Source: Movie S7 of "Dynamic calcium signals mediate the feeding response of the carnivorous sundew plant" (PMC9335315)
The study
The authors made transgenic Drosera spatulata sundews expressing the calcium sensor GCaMP3 and film their leaves while giving prey-associated stimuli: live flies, mechanical touch or salt solution. The plant is a small rosette; the hairs on the upper leaf surface are called tentacles, most with a glandular, mucilage-secreting tip.

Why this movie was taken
It belongs to the touch experiments, in which a leaf was touched by hand with a glass Pasteur pipette, either lightly or hard. Here the touch is hard, with some lateral movement of the probe. Single panel, several leaves of one plant in view, fluorescent dissecting microscope. GCaMP3 brightens when cytoplasmic calcium rises; the display appears to run from dark blue (low) to green (higher), but the colour scale is not described. The touched leaf is not labelled in the two frames seen. The clock (min:s) runs from 00:00 to 01:32 over 24 frames, about 4 s apart if evenly spaced. Whether 00:00 is exactly the touch is not stated for the movie. Scale bar 2.5 mm.

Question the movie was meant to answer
Does calcium change in the plant after a hard touch to a leaf, and if so when and where?

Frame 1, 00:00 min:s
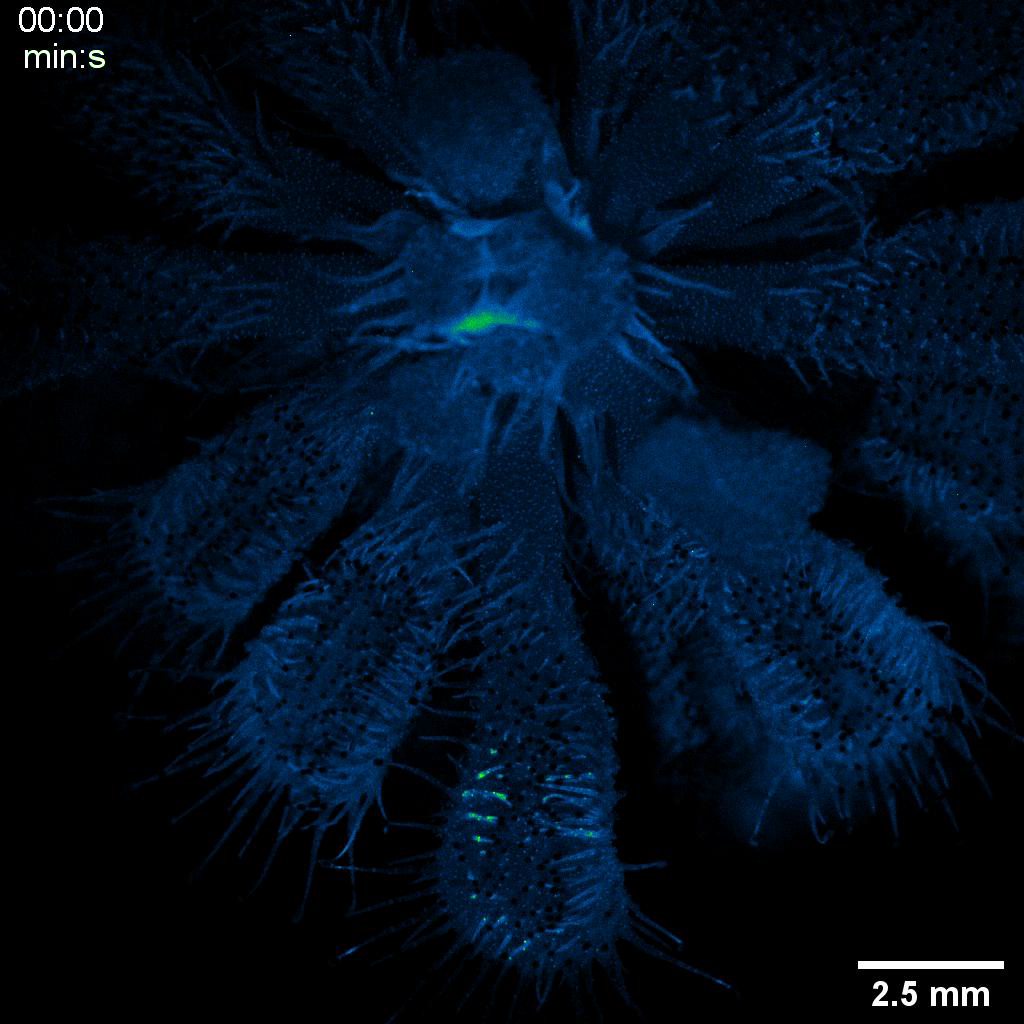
The sundew is a flypaper trap: each leaf of the rosette carries stalked tentacles, most ending in a gland that secretes sticky mucilage and later digestive enzymes. In other work on sundews, touching a tentacle head triggers action potentials that run down the stalk, and the tentacle bends; sustained stimulation by prey can also curl the blade, with jasmonate signalling involved in that slower response. Calcium entering the cytoplasm is a candidate link between touch and these responses, and GCaMP3 reports it here. The experiment asks whether a hard, dragging touch raises calcium only in the struck tentacles, or also in the blade and other leaves.

Most of the plant is at low calcium: blades, petioles and most tentacles give only dim GCaMP3 signal, and many tentacle heads look dark, probably because gland pigment masks it. One leaf stands apart. Short segments of several stalks along both sides of its blade, and a few spots near its tip, are already bright, while the blade between them stays dim. These tentacles were probably stimulated before this recording began: the authors' gentle-touch recording (Movie S6) shows what is evidently the same leaf, with dim stalks before contact and many of these same stalks lit afterwards. The bright band among the young leaves at the rosette centre could be raised calcium, or strong baseline fluorescence in dense young tissue; later frames should help separate these.

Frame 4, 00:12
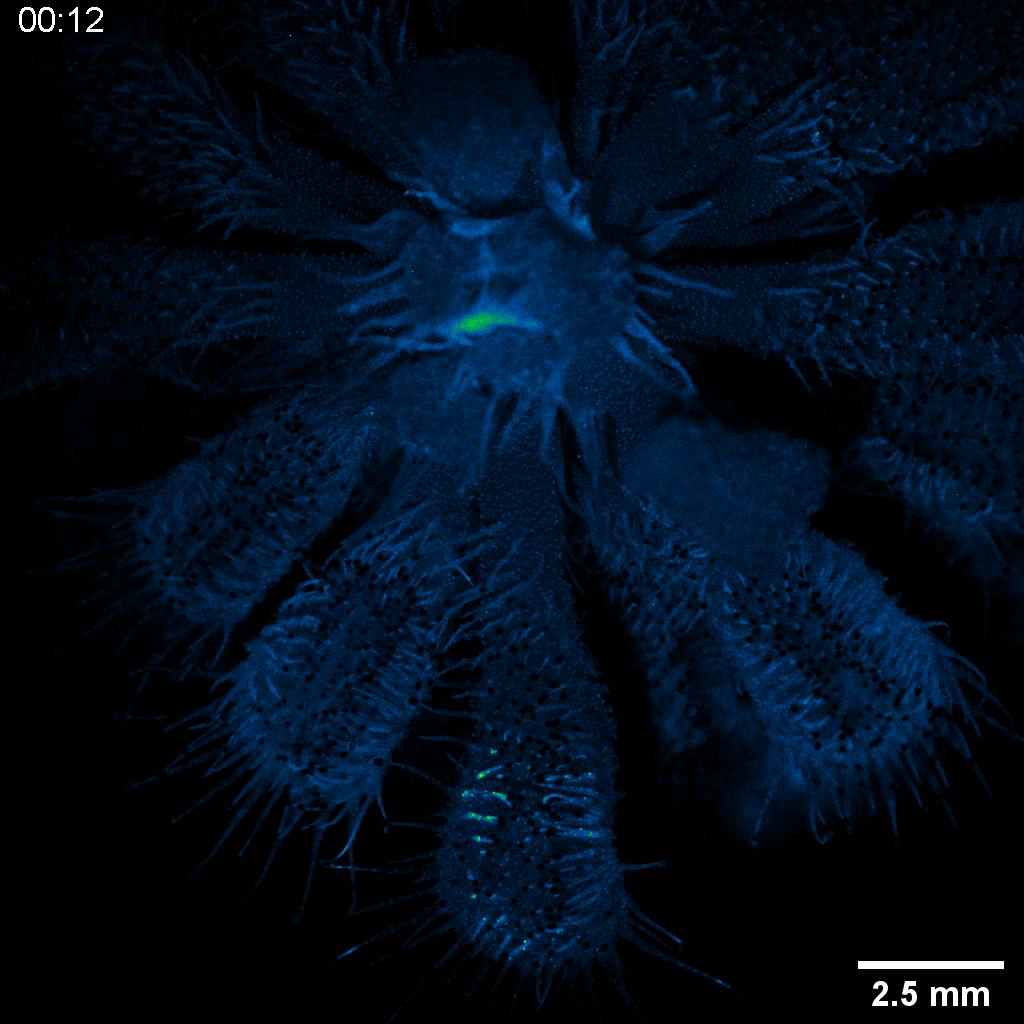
The plant holds a steady calcium state over these 12 s: the blades, petioles and tentacles of every leaf in view keep the same dim GCaMP3 signal, and no rise starts or spreads. The bright stalk segments on the one distinctive leaf stay in the same cells, dimming slightly at most and not extending toward the tentacle bases or into the blade, and no tentacle bends.

That steadiness argues against a touch in the last few seconds, because a fresh touch-evoked transient would be expected to change over this time. A lingering response to an earlier stimulus fits better: in the gentle-touch recording of this leaf (Movie S6), the blade and most stalks recover within about half a minute, but a few stalks are still bright about 50 s after contact. Those cells may clear calcium slowly or keep admitting it; high sensor expression could add to their brightness. The equally constant band among the young leaves now also looks more like baseline fluorescence than a calcium event. The hard touch has probably not yet happened, since no tentacle on any leaf has been displaced, so this stretch serves as the baseline.

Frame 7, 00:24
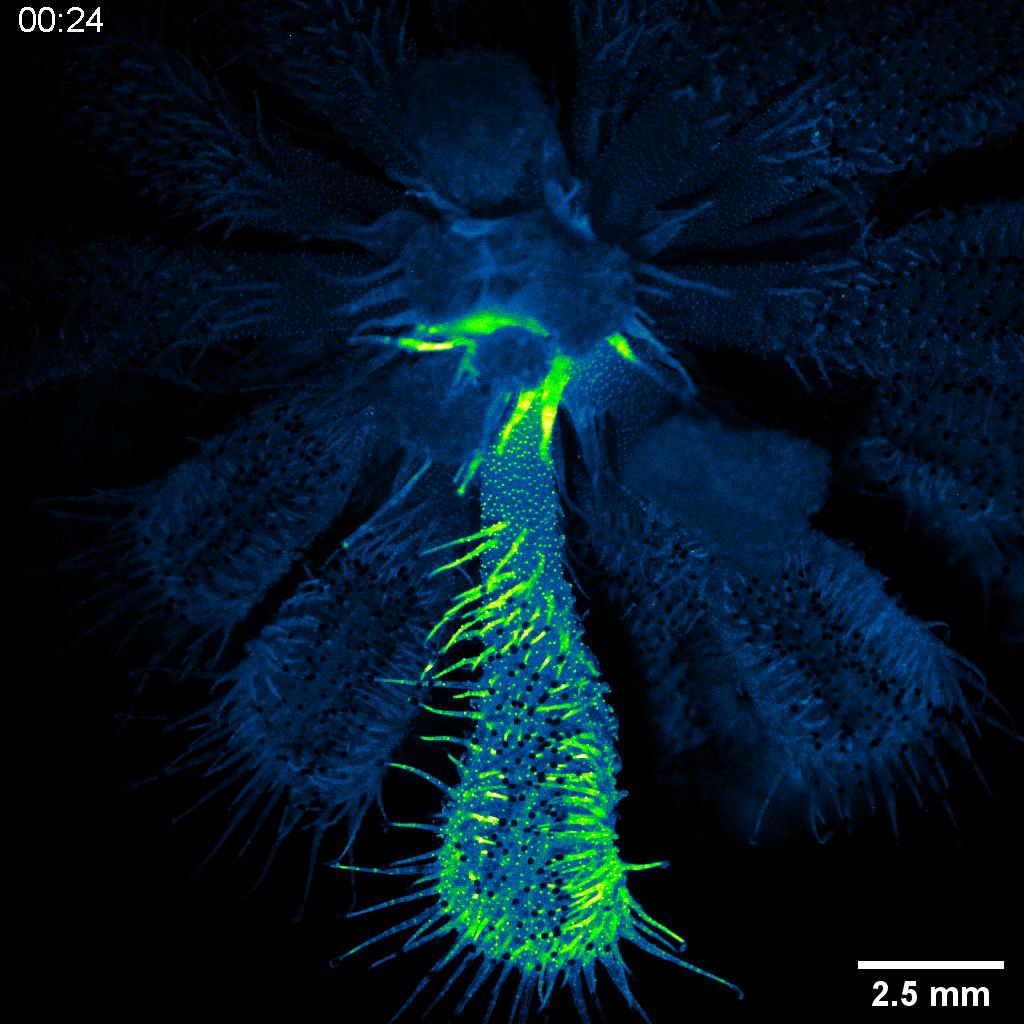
The hard touch has landed between 00:12 and 00:16, and calcium rises in the struck leaf and travels out of it to the rosette centre. The tentacles on the leaf that carried the bright stalks are pushed sideways and regrouped between those two frames, by about 0.05 mm on average along one side, while no other leaf moves; they spring back only slightly and keep the new arrangement, as expected of sticky tentacles dragged by a probe. By 00:16 GCaMP3 brightens in many stalks, most of all on the side displaced furthest, with a faint patch of blade beside them, so the response begins within 4 s of contact. By 00:20 almost the whole blade, its tentacles and small surface dots, perhaps sessile glands, are bright, and the petiole is brightening. By 00:24 the signal reaches the petiole base and elongated hairs or stipules among the young leaves, while neighbouring blades stay dim.

The front covers about 5 mm of blade and petiole between 00:16 and 00:20, roughly 1.3 mm/s, too fast for diffusion of calcium alone. An electrical signal opening calcium channels could carry it, or wound chemicals such as amino acids swept along the veins, as proposed in Arabidopsis, where waves run at about 0.06–1 mm/s [PMC9586480]. The old bright stalk segments brighten further and the central band gains signal, so neither is autofluorescence alone. Apart from the push, no tentacle bends.

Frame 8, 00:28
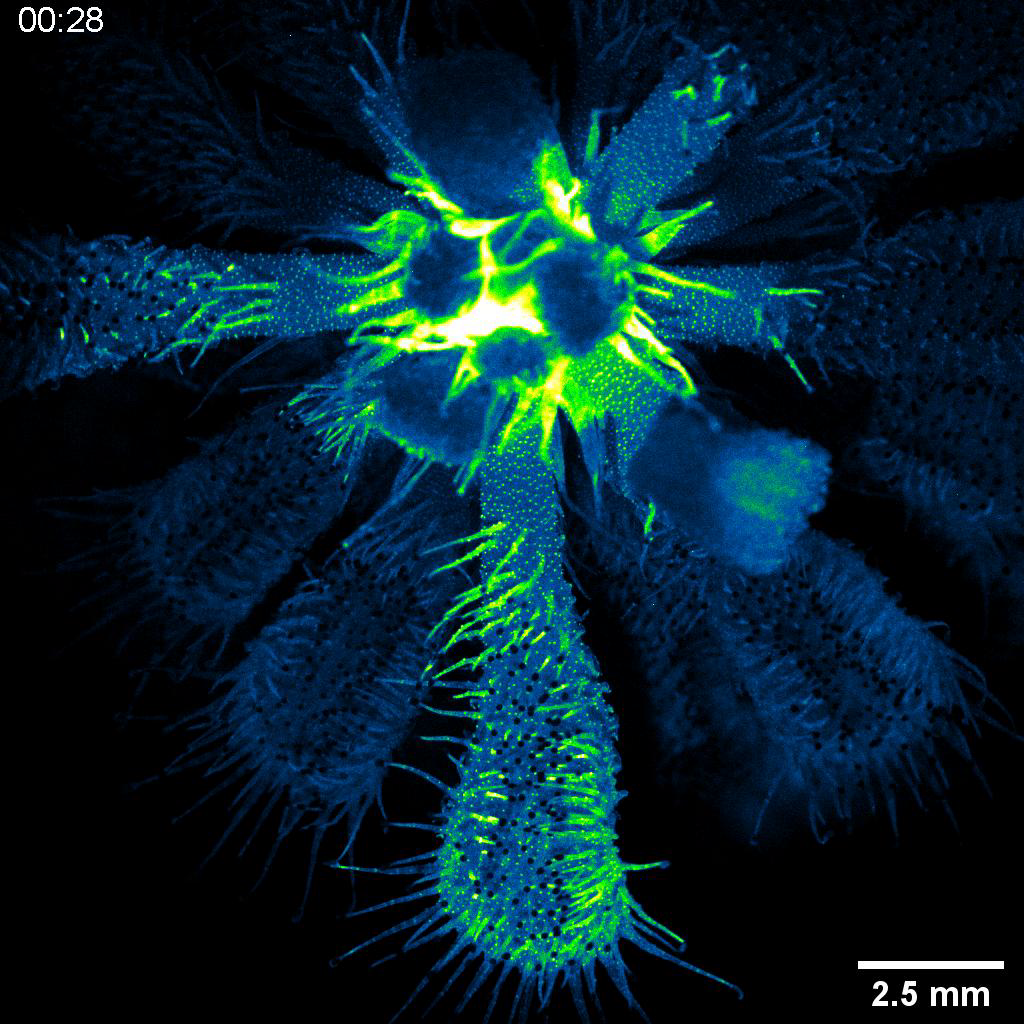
The calcium response has become systemic: having crossed the rosette centre, it now runs outward into several untouched leaves. The tissue between the young leaves and the hairs at the leaf bases reach the brightest GCaMP3 signal so far. From there calcium rises base-first along at least five other petioles. In two leaves it already reaches blade tentacles, more than 5 mm out in one and nearly 7 mm in the other, so the front moves at up to 1.6 mm/s or more, above the Arabidopsis range.

The spread is uneven so far. Several leaves beside the touched one stay dim, while leaves across the rosette respond, which argues against simple spread to the nearest tissue. Shared vascular connections probably guide it, as with wound signals in Arabidopsis, where glutamate receptor-like channels help relay them. Weaker sensor expression or later arrival in the dim leaves is also possible.

The touched blade stays bright but dims slightly, perhaps the start of calcium removal. Most of the rounded, out-of-focus organs near the centre, probably furled young leaves, are still dim. One is not: its half farther from the rosette centre has already risen about fourfold while the half nearer the centre has not responded. If this young leaf is folded back on itself, the signal may be entering at the fold, through a petiole hidden beneath. No tentacle visibly bends.

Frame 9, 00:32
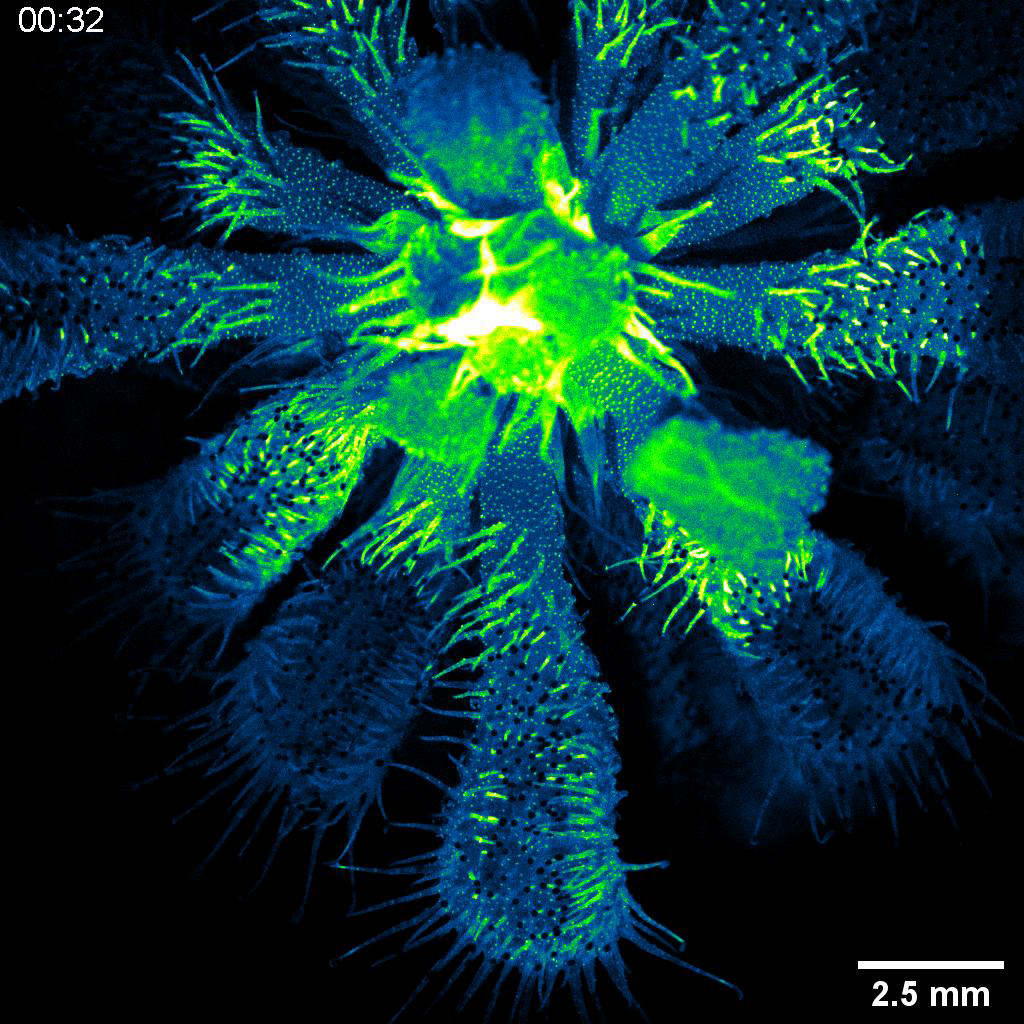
The calcium response now reaches almost every leaf in view, young and old. Three leaves next to the touched one, dim at 00:28, raise calcium in their petioles or basal tentacles, while their outer blades stay dim. The earlier unevenness was therefore largely a difference in arrival time, though a route through vascular connections remains plausible.

In the older leaves calcium climbs from base to tip. In several, the front advances about 2.7–3.3 mm in 4 s, roughly 0.7–0.8 mm/s, slower than the first runs out from the centre. Most of the rounded central organs, probably furled young leaves, now brighten strongly too; one beside the brightest tissue is still partly dark, so proximity alone does not set timing, and immature veins may delay the relay. In the furled leaf that lit only in its outer half at 00:28, the half nearer the rosette centre now rises about sixfold, so calcium crosses this organ from outer to inner end within 4 s. That fits a folded young leaf, with its tip probably turned back toward the centre. Branching lines across it, possibly veins or folds, are now brighter than their surroundings.

The touched leaf's petiole and blade dim further, probably as pumps clear calcium, while the central hairs and tissue stay intense. No tentacle visibly bends, so systemic calcium has not yet produced movement.

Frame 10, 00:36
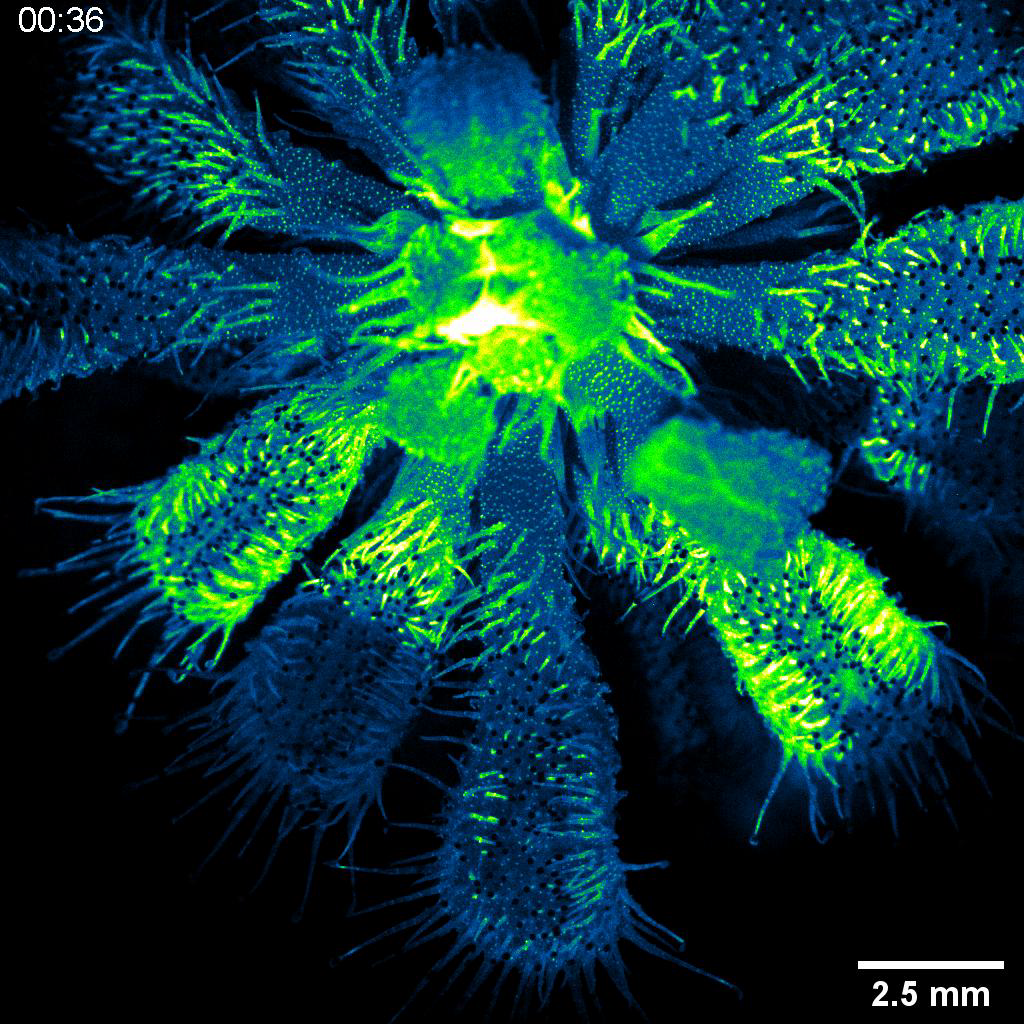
The calcium wave is now filling the blades of untouched leaves, running from base toward tip. In the leaf beyond the rounded, probably furled young leaf, the front advances about 2.6 mm along both margins in 4 s, roughly 0.65 mm/s. This supports slower travel in blades than the first rapid crossing, perhaps because the signal now branches through finer veins and cell layers.

GCaMP3 rises in the blade surface as well as the tentacle stalks, so blade cells take part; the stalks look brightest, partly because they overlap. Another leaf has filled almost to its tip, while its neighbour has responded only in the basal part. An older, lower leaf that was dim at 00:32 now lights its basal tentacles, again suggesting late arrival rather than exclusion.

The touched leaf continues to dim while these leaves brighten, consistent with a relayed transient followed by calcium removal. The central tissue remains intense. No tentacle visibly bends, so a blade-wide calcium rise has not yet produced visible movement.

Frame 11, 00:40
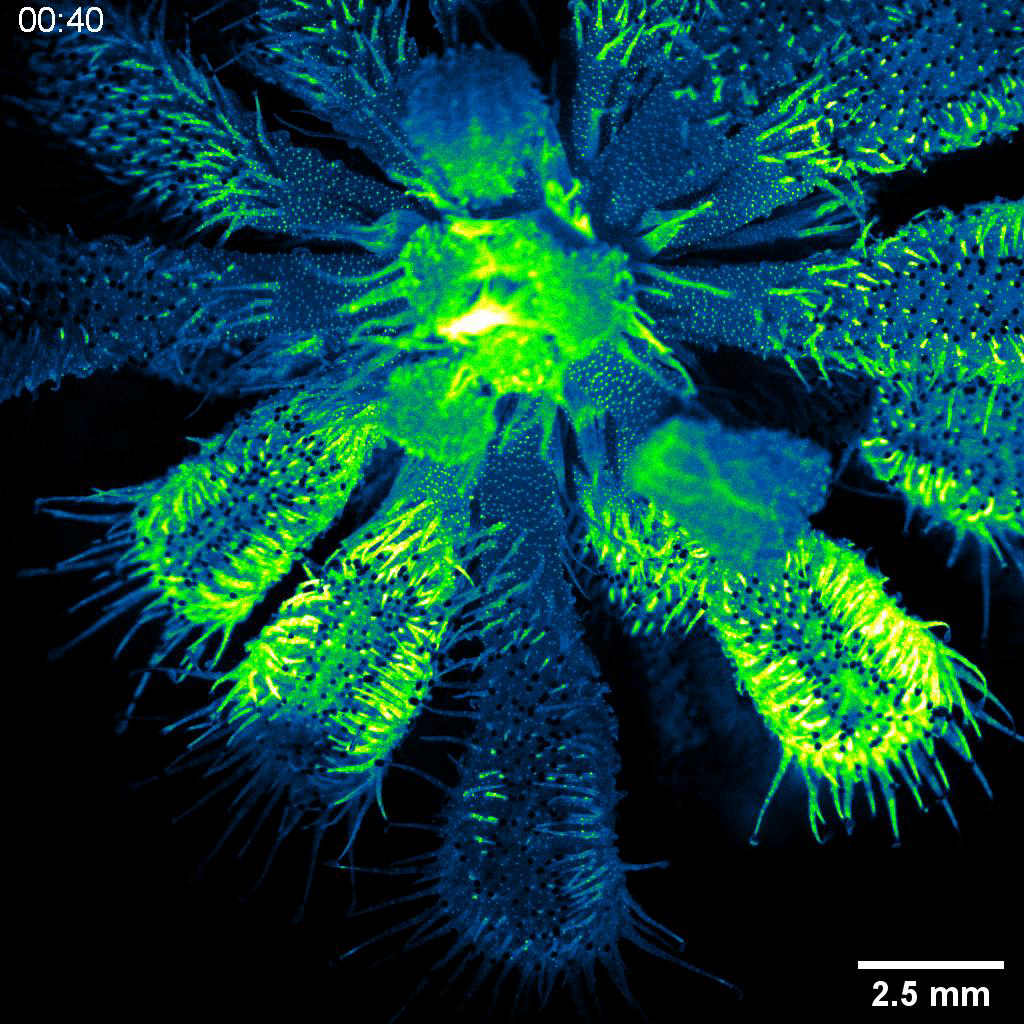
The calcium wave is completing its run through some untouched leaves and is still advancing in others. In the leaf beyond the furled young leaf, calcium reaches the blade tip and the marginal tentacles, which light together with the blade next to them. The signal thus reaches these untouched tentacles through the leaf, whereas in directly touched tentacles of other sundews action potentials start below the head and run to the stalk base without entering the blade [PMC10181276]. Direction within a single stalk cannot be resolved at 4 s per frame.

Two other leaves fill by about 2.2 mm in 4 s, roughly 0.6 mm/s, similar to the earlier blade speeds. The front does not simply slow with distance, as a freely diffusing signal would, so either regeneration along the way or transport by bulk flow in the veins could carry it. In the older leaf underneath, the front covers only about 1 mm, perhaps because of age or foreshortening.

The furled young leaf, fully lit at 00:32, is now losing calcium: the outer half, which lit first, has lost more of its rise than the half nearer the centre. The touched leaf keeps fading and the central tissue dims, consistent with calcium removal following the wave outward. No tentacle visibly bends.

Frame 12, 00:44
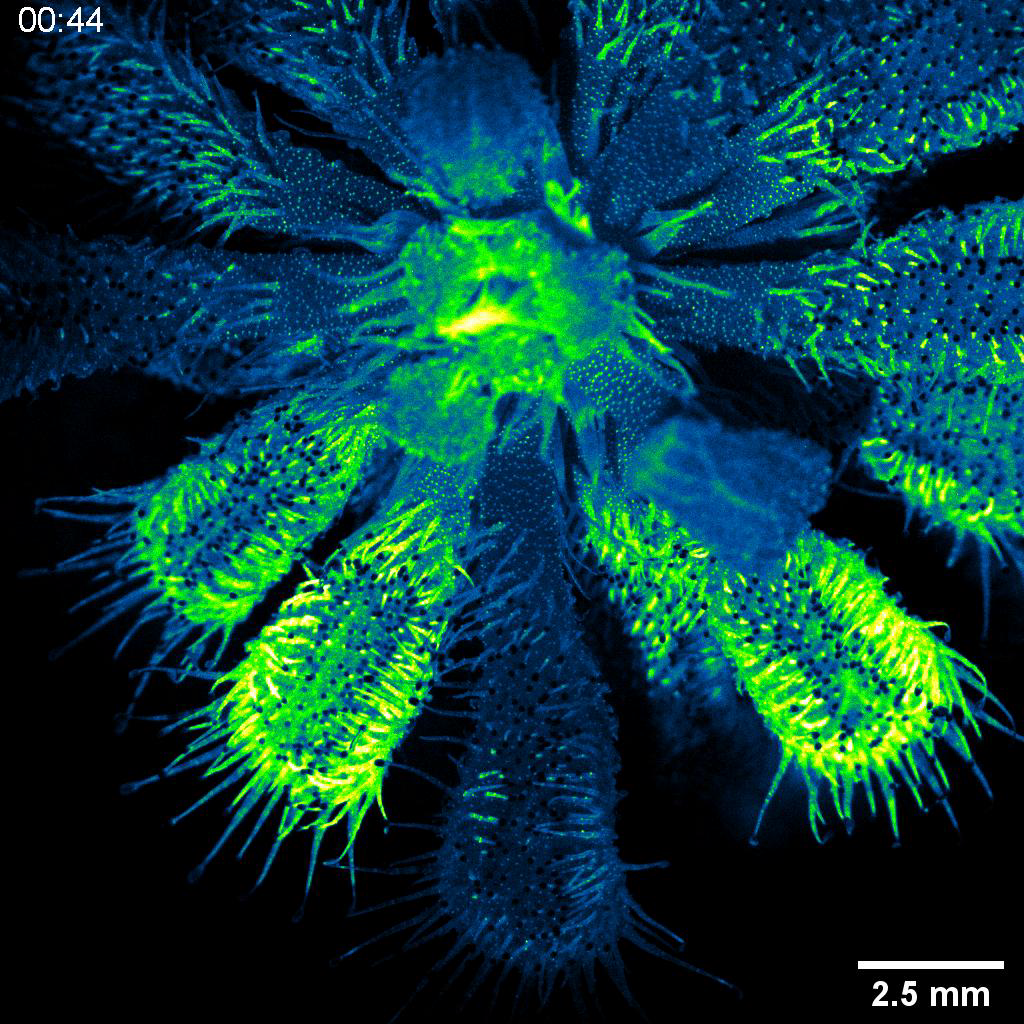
The calcium wave finishes its run through another untouched leaf while recovery spreads behind it. In the leaf beside the touched one, GCaMP3 rises through the last 1.5–2 mm of blade and the marginal tentacles within 4 s. Blade and tentacles light in the same frame; stalk bases look brighter than stalk ends, which may only reflect their thickness. The older leaf underneath also gains signal, but its front advances only about 1 mm.

The furled young leaf is clearing calcium throughout. Its outer half, which responded first, is well on the way to its resting level, and the half nearer the rosette centre, reached 4 s later, remains brighter. Branching lines persist there, possibly veins or folds, so vein-associated cells may hold calcium longest. Immature cells thus respond fully and recover in about the order they were reached.

The central tissue dims further, and mid-blade tissue near the base of the newly filled leaves starts fading while their tips and stalks stay bright. Clearance therefore seems to follow the wave's order. The touched blade is now dim except for its original stalk segments, so those cells probably hold a lasting signal besides the transient. No tentacle visibly bends.

